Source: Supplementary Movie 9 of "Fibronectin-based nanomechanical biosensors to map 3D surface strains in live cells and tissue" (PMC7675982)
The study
The authors make an ultra-thin, fluorescently labelled fibronectin mesh, lay it on cells or tissues, and track its deformation to measure surface strain.

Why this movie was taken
It gives a fuller strain calculation for a beating monolayer of human stem cell-derived cardiomyocytes (HES3 embryonic stem cells in the methods; one legend says iPSC) on a coverslip. It is a computed map, not a raw image: no cells are visible. The mesh (100 µm spacing, 10 µm lines) was filmed by wide-field fluorescence, and its intersections were tracked in X and Y. Black lines join tracked intersections, giving 25 four-sided elements. Fill colour is principal strain relative to the as-applied state (red positive, tension; grey zero; blue negative, compression; scale about -0.07 to 0.07). White arrows give principal direction. The first frame is the zero-strain reference, so its arrows probably carry no information. Printed clock 0.0 to 1.9 s; scale bar 100 µm. Whether this field was paced is not stated.

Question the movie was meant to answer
How do the size, sign and direction of principal strain vary across the monolayer and over time as the cardiomyocytes beat?

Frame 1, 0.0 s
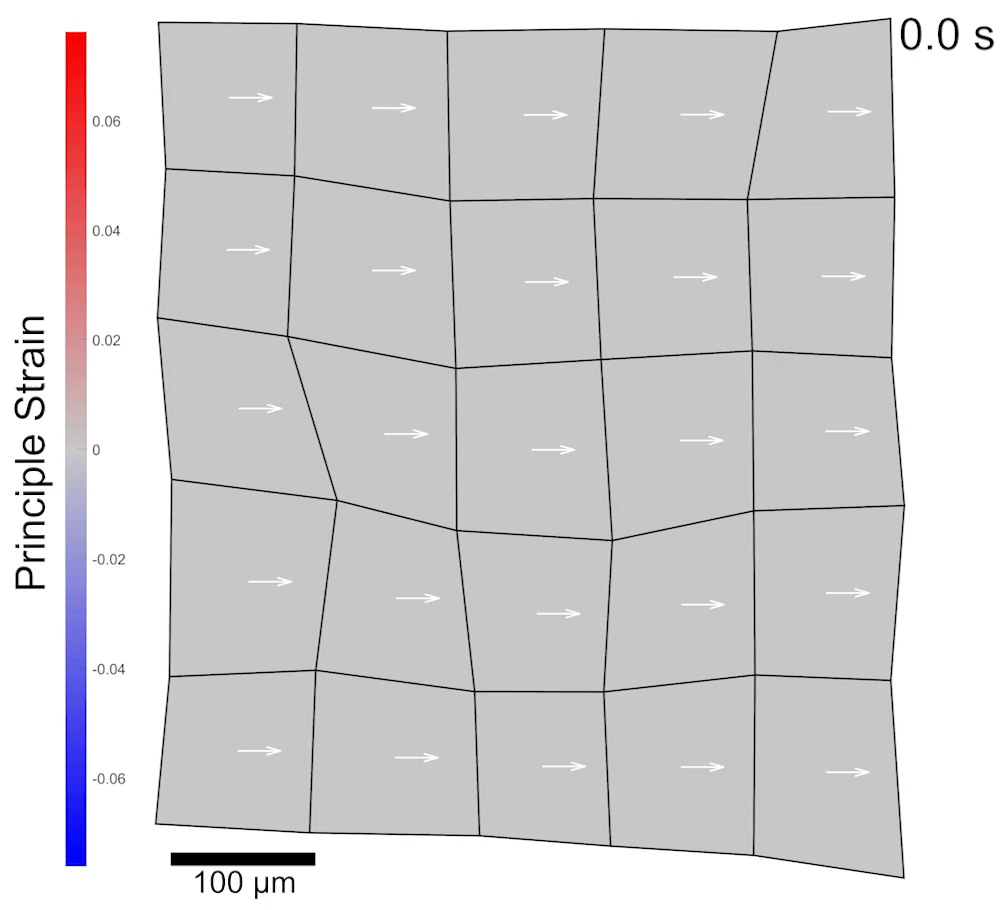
The system is a sheet of human stem cell-derived cardiomyocytes anchored to a coverslip, with a fibronectin mesh riding on its upper surface. In cardiomyocytes generally, an action potential admits calcium, which triggers further release from the sarcoplasmic reticulum. Calcium binding to troponin then lets myosin shorten the sarcomeres, and calcium reuptake allows relaxation. Gap junctions spread excitation, while adherens junctions and desmosomes transmit force. Because the sheet is attached below and at its margins, cells that shorten earlier or harder should stretch their neighbours, so compression and tension can coexist. Immature myocytes with poorly aligned myofibrils may also shorten along different axes.

Here the monolayer serves as its own reference: every element is assigned zero and the identical arrows say nothing about fibre direction, so resting tension is invisible. The cells are probably just entering a beat. In the companion calcium recording of this field (Supplementary Movie 4), calcium has already risen in the lower and right-hand cells while the upper-left ones remain at baseline. That recording also shows mesh lines torn or loose beside the skewed element left of centre and near the right side, so some straight outlines bridge gaps. An element spans several cells, but its displayed value appears to follow the larger principal strain near one corner rather than an average.

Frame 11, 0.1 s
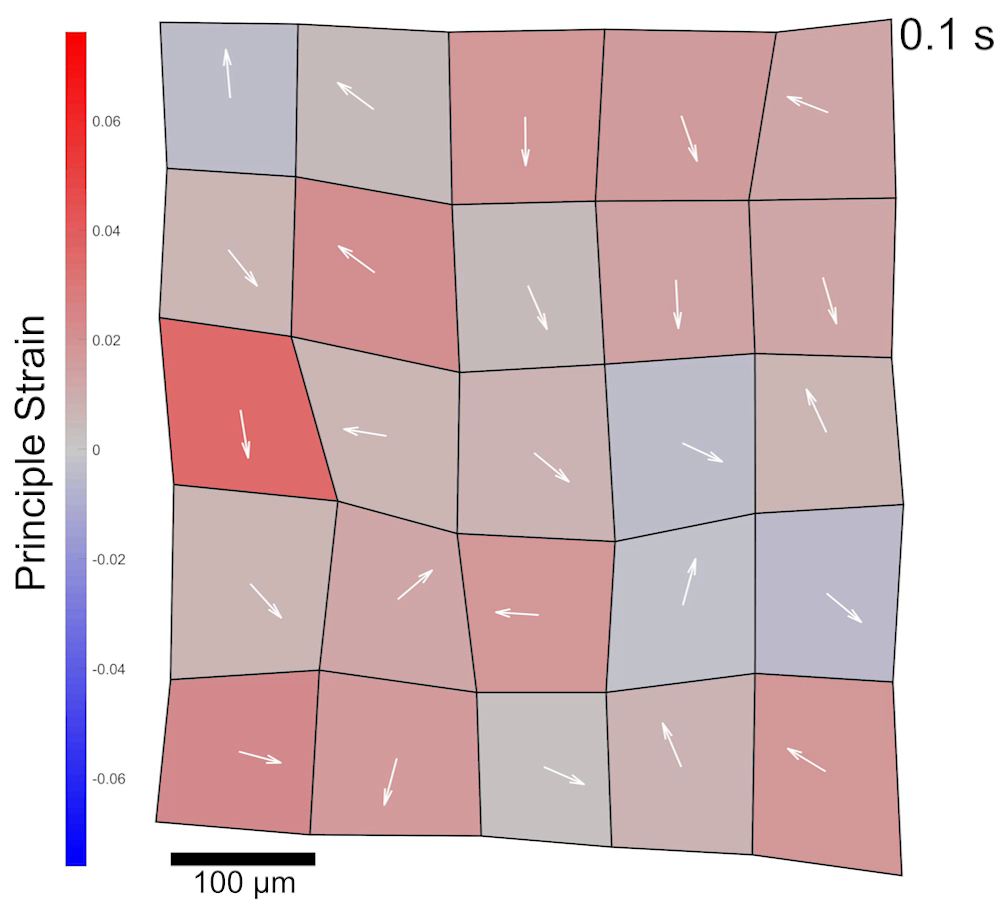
The sheet begins to contract, with its lower and right-hand cells shortening first and pulling on cells that are not yet active. Most elements read mild tension (about 0.005 to 0.02), and only three adjoining elements right of centre and one corner read slight compression. The mesh outline shows more shortening than those values suggest: the inner right-hand patch loses about 3% of its area and the two patches above it about 2%. Junctions just above the group shift about 3-4 µm toward it, which favours real contraction over random tracking error.

The strongest stretch, near 0.035 at the left margin, comes largely from its lower outer corner moving about 4 µm downward, and that patch gains about 2% in area. In the companion calcium recording, cells in this patch are among the last to be activated, about 0.1 s after those just below, so early-shortening neighbours probably pull on cells that are still slack. Positive strain does not mean cells are passive, because the displayed value is mostly the larger principal strain and shortening along the other axis is hidden. At such small strains, direction is error-prone.

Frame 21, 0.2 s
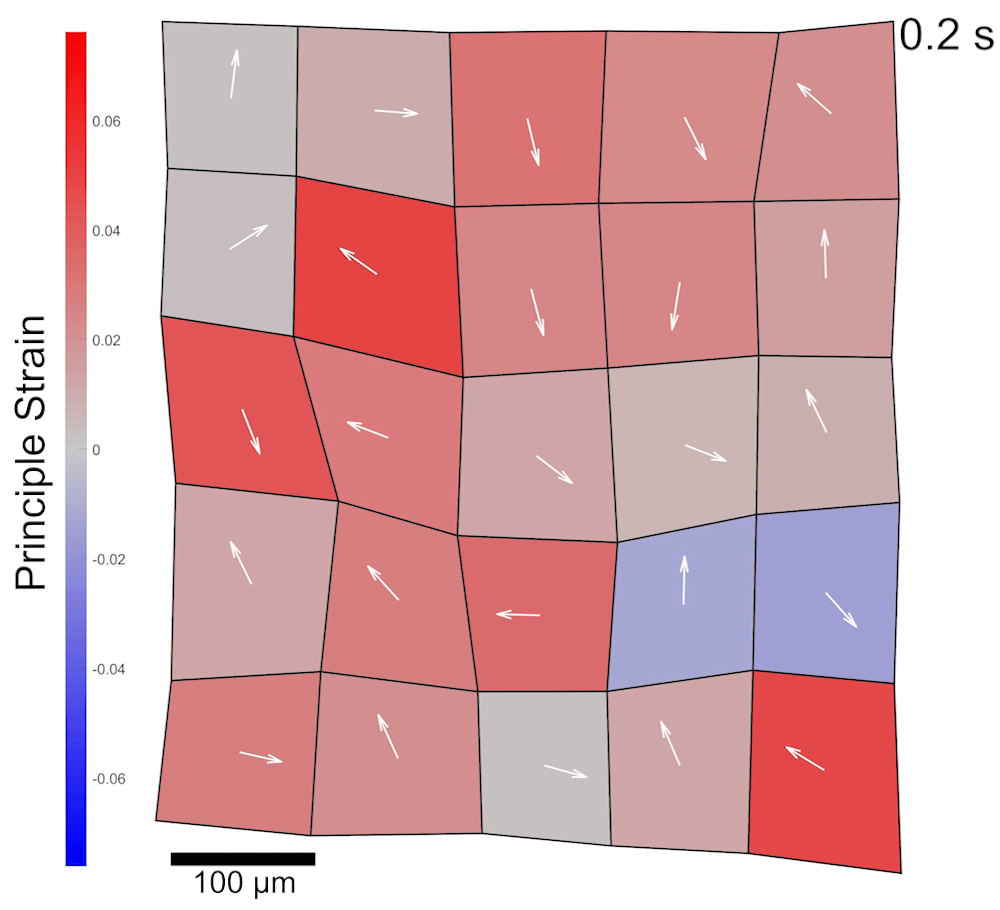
The monolayer loads further, and shortening spreads over much of its right and lower part. The two elements near the right margin deepen to about -0.013 and -0.016, but the area lost is larger and wider: about 6% in the inner one and in the patch above its partner, and about 3% in the patches between and beyond them, although some of these read zero or slight tension. Shortening along one axis is probably masked there by stretch along the other. Summed over the field, the sheet is about 0.6% smaller than at the start, so the prevalence of positive values does not mean that it is mainly being pulled from outside.

The junction below the pair has moved up about 3 µm, and the corner element beneath rises from about 0.02 to 0.05, as expected if active myocytes drag attached cells. Up and left of centre, another patch reaches about 0.05 along an unchanged axis as its inner corner is drawn about 8 µm from its start toward the right-hand group. The left-margin stretch grows to about 0.043, so it was probably not a one-step tracking error. Axes hold in the strongly strained patches but swing in several weak ones.

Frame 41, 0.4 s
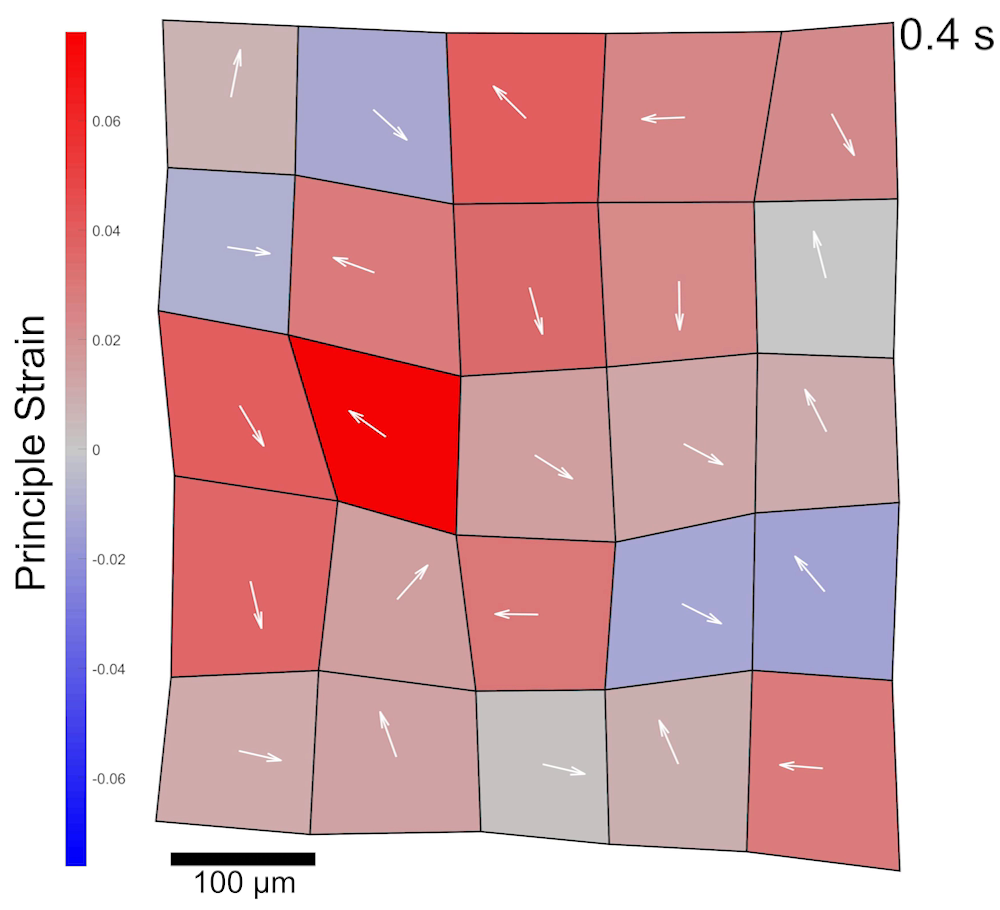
A second group of myocytes, in the upper left, now shortens and pulls on the cells below it. Two diagonally touching elements pass from near zero or slight tension to about -0.01, the left-margin one first; that patch goes from its resting area to nearly 3% smaller. Its lower outer corner rises about 4 µm and its lower inner corner moves back outward, while the element diagonally inward goes from about 0.03 to the top of the scale. Its outline supports real but smaller stretch, about 0.04 at that corner and 0.02 over the patch, and a torn mesh line beside it makes the displayed peak uncertain. Farther down the margin, another patch rises to about 0.035, lengthening toward the same group.

The compressed pair still reads near -0.015, but the right side is past its greatest shrinkage, reached around 0.2-0.3 s, and the stretched corner below eases to about 0.03. The companion calcium recording shows upper-left cells activated about 0.1 s after the right-hand ones, so late excitation probably explains much of this order. That is slow: paced human stem cell-derived monolayers elsewhere conducted at about 13-16 cm/s, a few milliseconds over this distance (PMC10813327). Weak or patchy coupling could be responsible.

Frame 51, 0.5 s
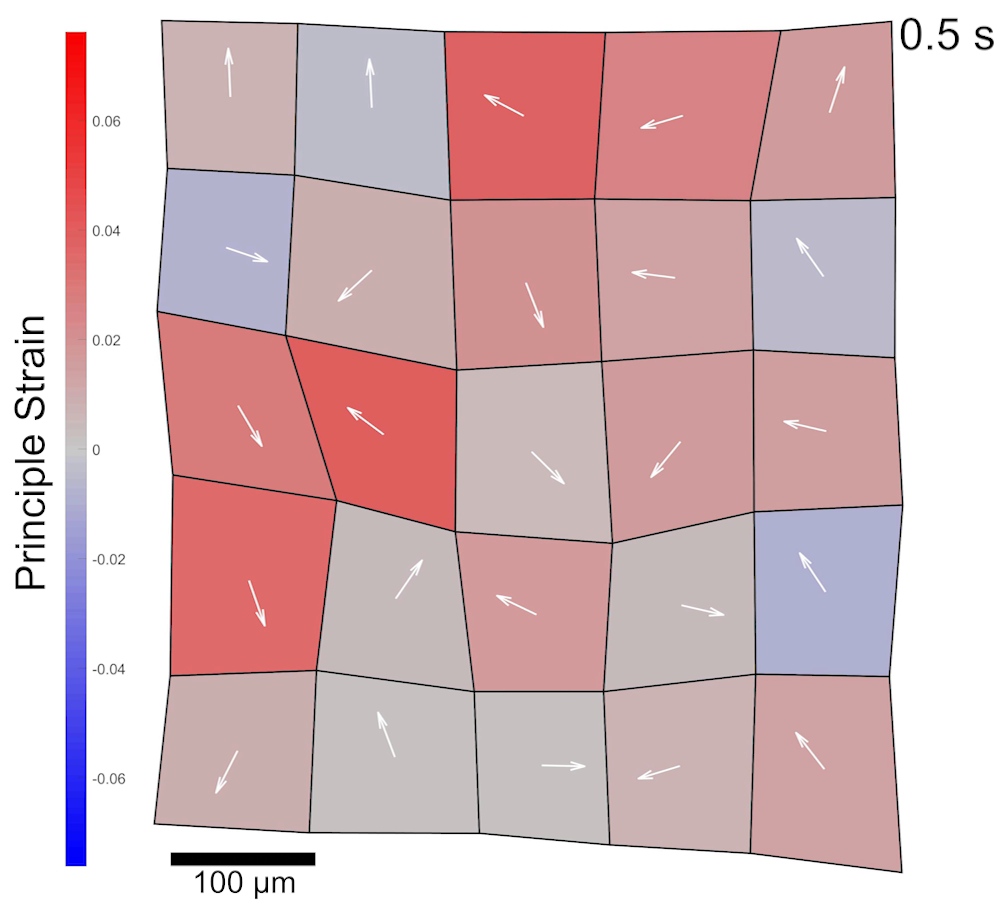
The monolayer starts to relax from the right: as calcium is taken back up and crossbridges detach, shortened cells lengthen again and release their neighbours. The inner right-hand patch recovers from almost 6% to about 1% area loss and its value goes from -0.013 to near zero. The patch above its partner recovers completely. The junction below the pair springs back down and outward a few micrometres, and the corner patch beneath eases to about 0.013. The stretch left of centre falls from the top of the scale to about 0.04, and several central elements roughly halve or drop near zero.

Release is uneven. The upper-left margin patch stays about 3% smaller than at the start and near -0.01, and its diagonal neighbour shrinks further, so these cells probably still hold force. They were activated about 0.1 s later in the companion calcium recording, which fits this lag. The stretched top-row and lower left-margin patches barely change, probably because this later group still pulls on them. The outer member of the right-hand pair also remains compressed, its lower outer corner having risen about 3 µm. Axes swing mainly in weakly strained patches, where direction is least reliable.

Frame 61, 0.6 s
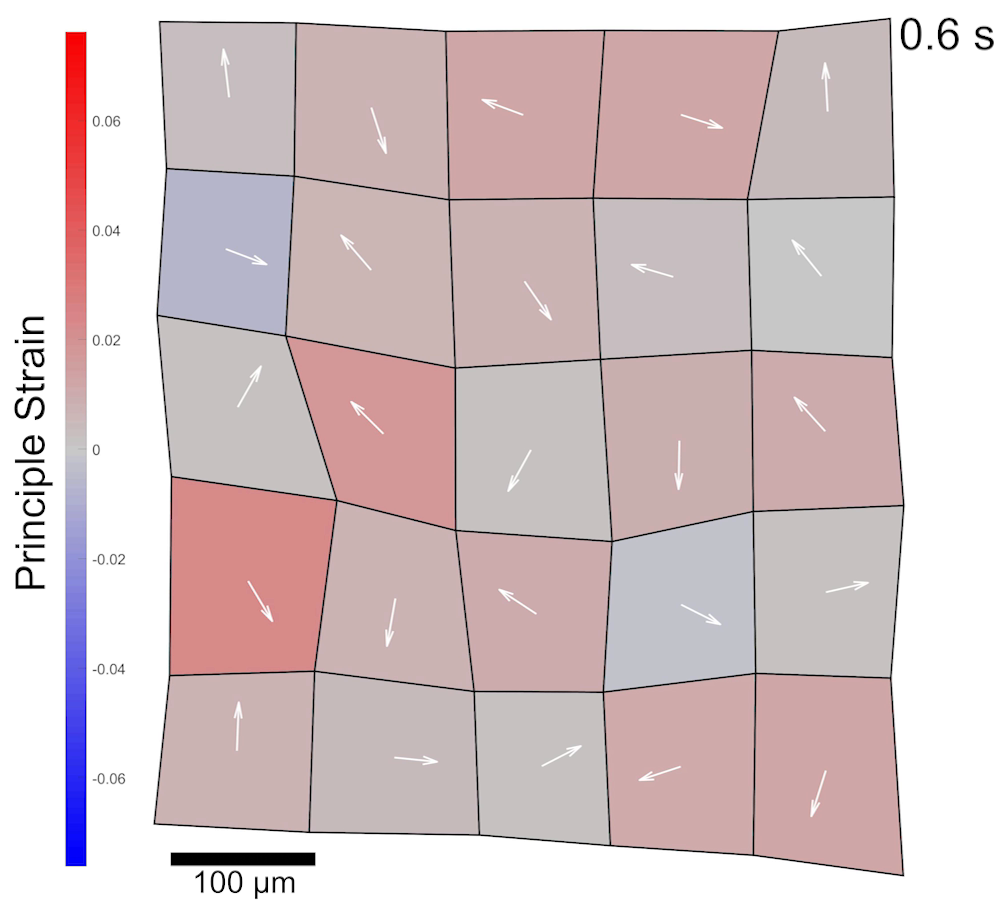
Relaxation now spreads to the patches that lagged a step ago, probably as calcium reuptake lets the later-activated upper-left myocytes stop pulling. The top-row stretch falls from about 0.04 to 0.012, the lower left-margin patch from about 0.035 to 0.023, and the patch left of centre halves again to about 0.02 along nearly the same axis. The lower left-margin cells themselves are activated early in the companion calcium recording, so their late stretch is more likely a continuing pull from above than slow release of their own force.

The upper-left group is letting go: its lower outer corner drops back about 3 µm, and the cells beneath lose nearly all their stretch, from about 0.03 to near zero. Yet the compressed margin patch stays near -0.007 and about 2% smaller in area, with its axis still mostly across the sheet, so its cells are probably still partly shortened. At the right, the outer patch of the pair reads near zero but remains about 1.6% smaller, so its recovery is incomplete; its inner partner's slight dip is too small to call renewed contraction. Residual tension near 0.01 elsewhere suggests incomplete relaxation or tracking error.

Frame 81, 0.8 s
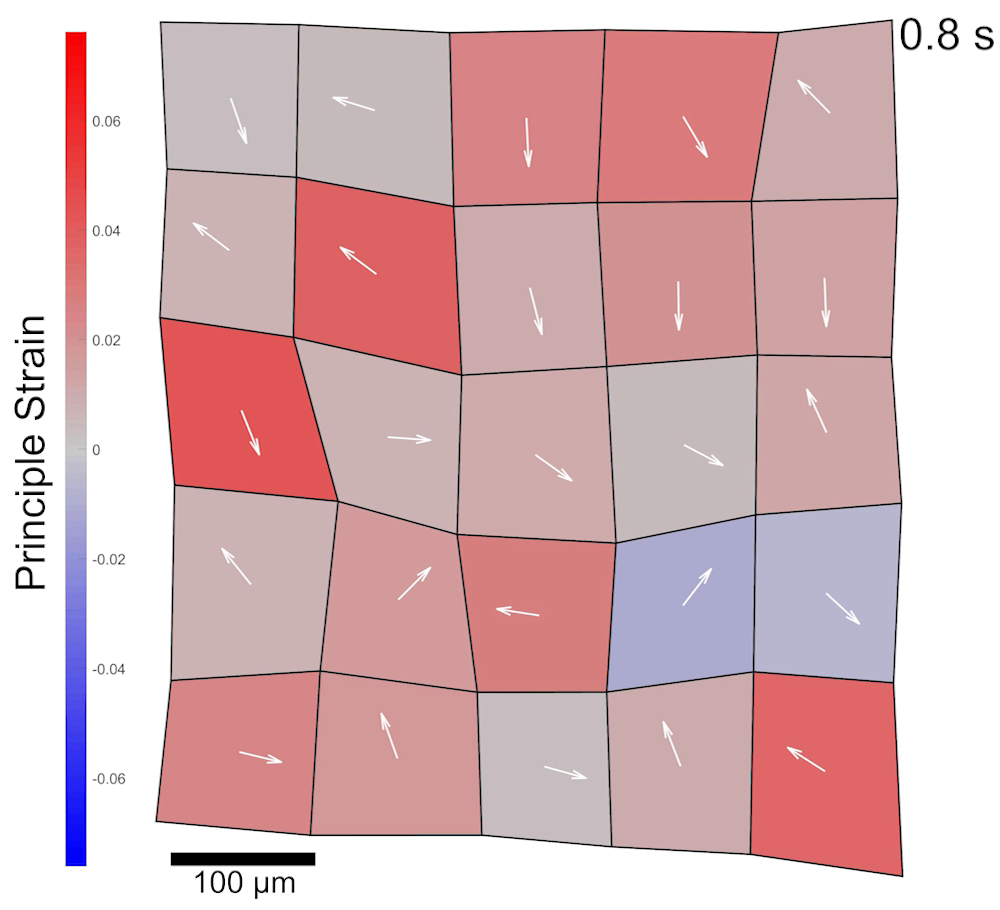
The monolayer finishes relaxing and then begins a second beat. Around 0.7 s most patches fall within a few thousandths of zero and the sheet's total area is back at its starting value, so the earlier residual strain was mostly incomplete relaxation. By 0.8 s the right-hand pair is compressed again, to about -0.011 and -0.006, and the corner below is stretched to nearly 0.04. Central and upper junctions shift some 3-7 µm toward the right-hand group, whose inner patch has lost about 5% of its area and the patch above its partner about 4%, consistent with strongly shortening cells hauling on attached ones.

The left-margin patch is stretched before this, reaching 0.02 as the sheet settles, and then about 0.043. Its lower outer corner moves downward while the rest of the sheet is still quiet. In the companion calcium recording, cells just below this patch activate about 0.1 s before those within it, so the early stretch is probably the lower cells' first pull on inactive neighbours. Diagonally inward and upward, stretch reaches nearly 0.04. The same recording gives a steady rhythm of about 90 beats per minute; regularity alone cannot say whether it was spontaneous or paced.

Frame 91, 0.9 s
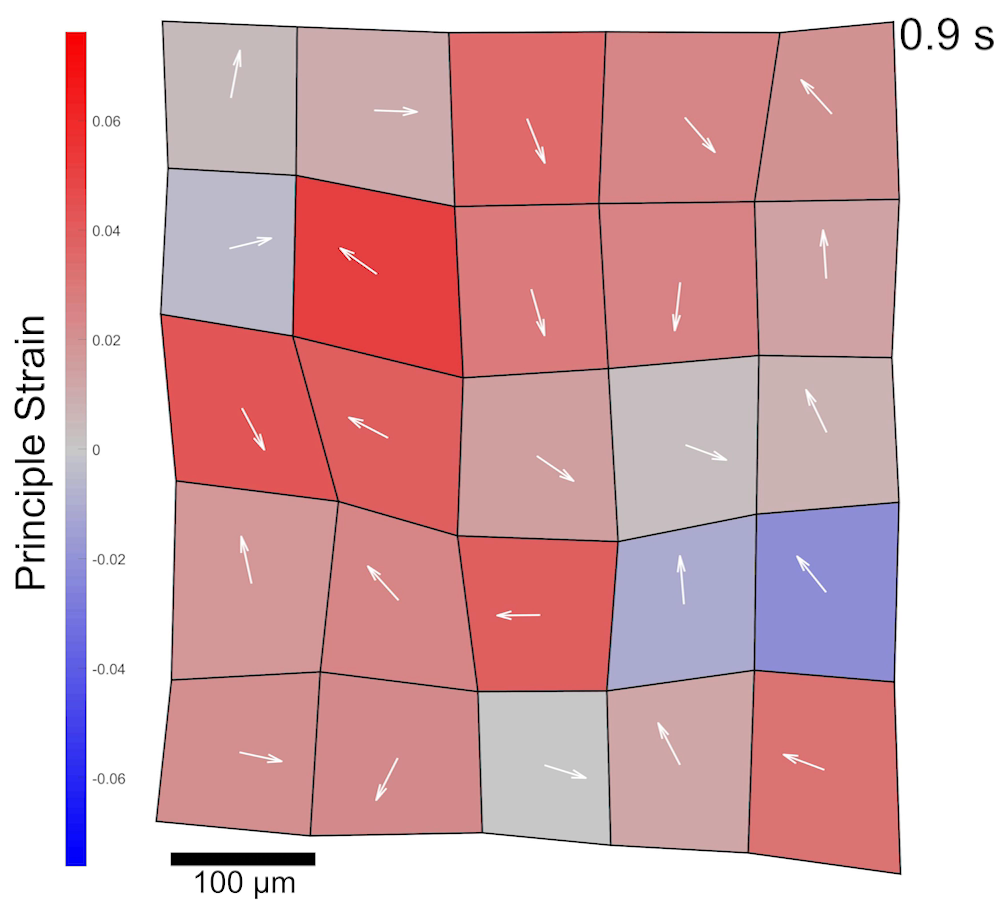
The second beat builds toward its peak, and the upper-left myocytes join after the right-hand group, the same order as in the first beat. The margin patch there passes from slight tension to about -0.005, its axis again running nearly across the sheet, as its lower outer corner rises about 2 µm. The cells below stay stretched near 0.043, and the next patch down rises from about 0.01 to 0.02 with a nearly lengthwise axis, suggesting that the pull is carried along the margin.

The outer member of the right-hand pair reaches about -0.021, deeper than in the first beat, while its partner holds near -0.011. The partner nevertheless has lost more area, about 6%, as has the patch above the outer member, so the contracting region is wider than the pair. Between the two groups, loaded cells stretch further, one patch to about 0.05 and the one below it from 0.01 to 0.04. The repeated order matches a repeated lag of about 0.1 s in calcium rise between right-hand and upper-left cells in the companion recording, so sequence of activation is the best-supported cause, though local stiffness or contraction speed may add to it.

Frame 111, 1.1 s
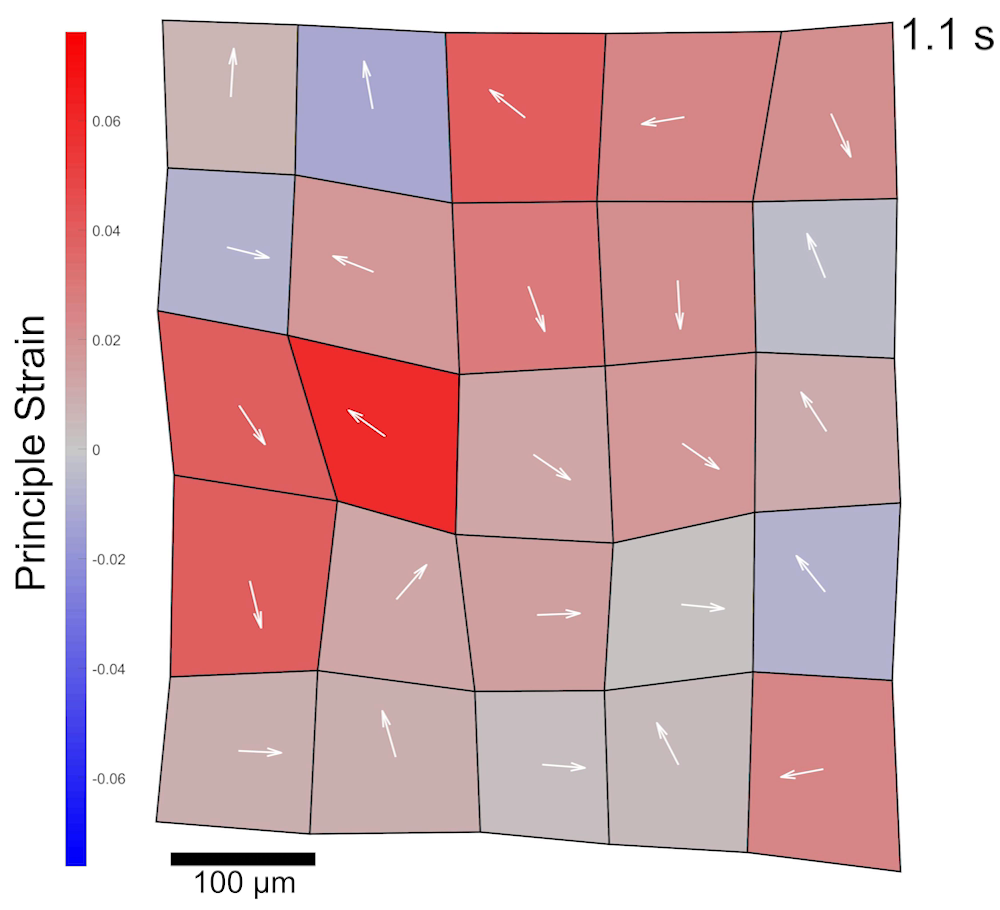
The second beat peaks near 1.0 s, then its two contracting groups part company: the right-hand myocytes relax while the upper-left ones still hold. At the peak, the sheet is about 0.8% smaller than at the start, the outer right-hand patch reaches about -0.024 and the patch left of centre about 0.067. By 1.1 s the outer member is at about -0.008 and the inner reads zero, although it is still nearly 4% smaller, so its release is under way rather than complete.

The upper-left pair instead holds at about -0.01, with the margin patch at its smallest area. Central junctions move back about 3 µm from the right-hand group, probably mostly elastic recoil as that anchor yields. The patch left of centre remains near 0.06 and the lower left-margin patch climbs to 0.04 lengthwise, probably pulled by the later group. The patch up and left of centre reads only about 0.02, down from 0.05, yet its area is still almost 3% enlarged, so its own cells are probably not the ones shortening; its right-hand anchor has more likely yielded.

The repeat fits a stable activation sequence, since right-hand calcium also falls earlier in the companion recording. Reversed arrowheads along one axis carry no meaning.

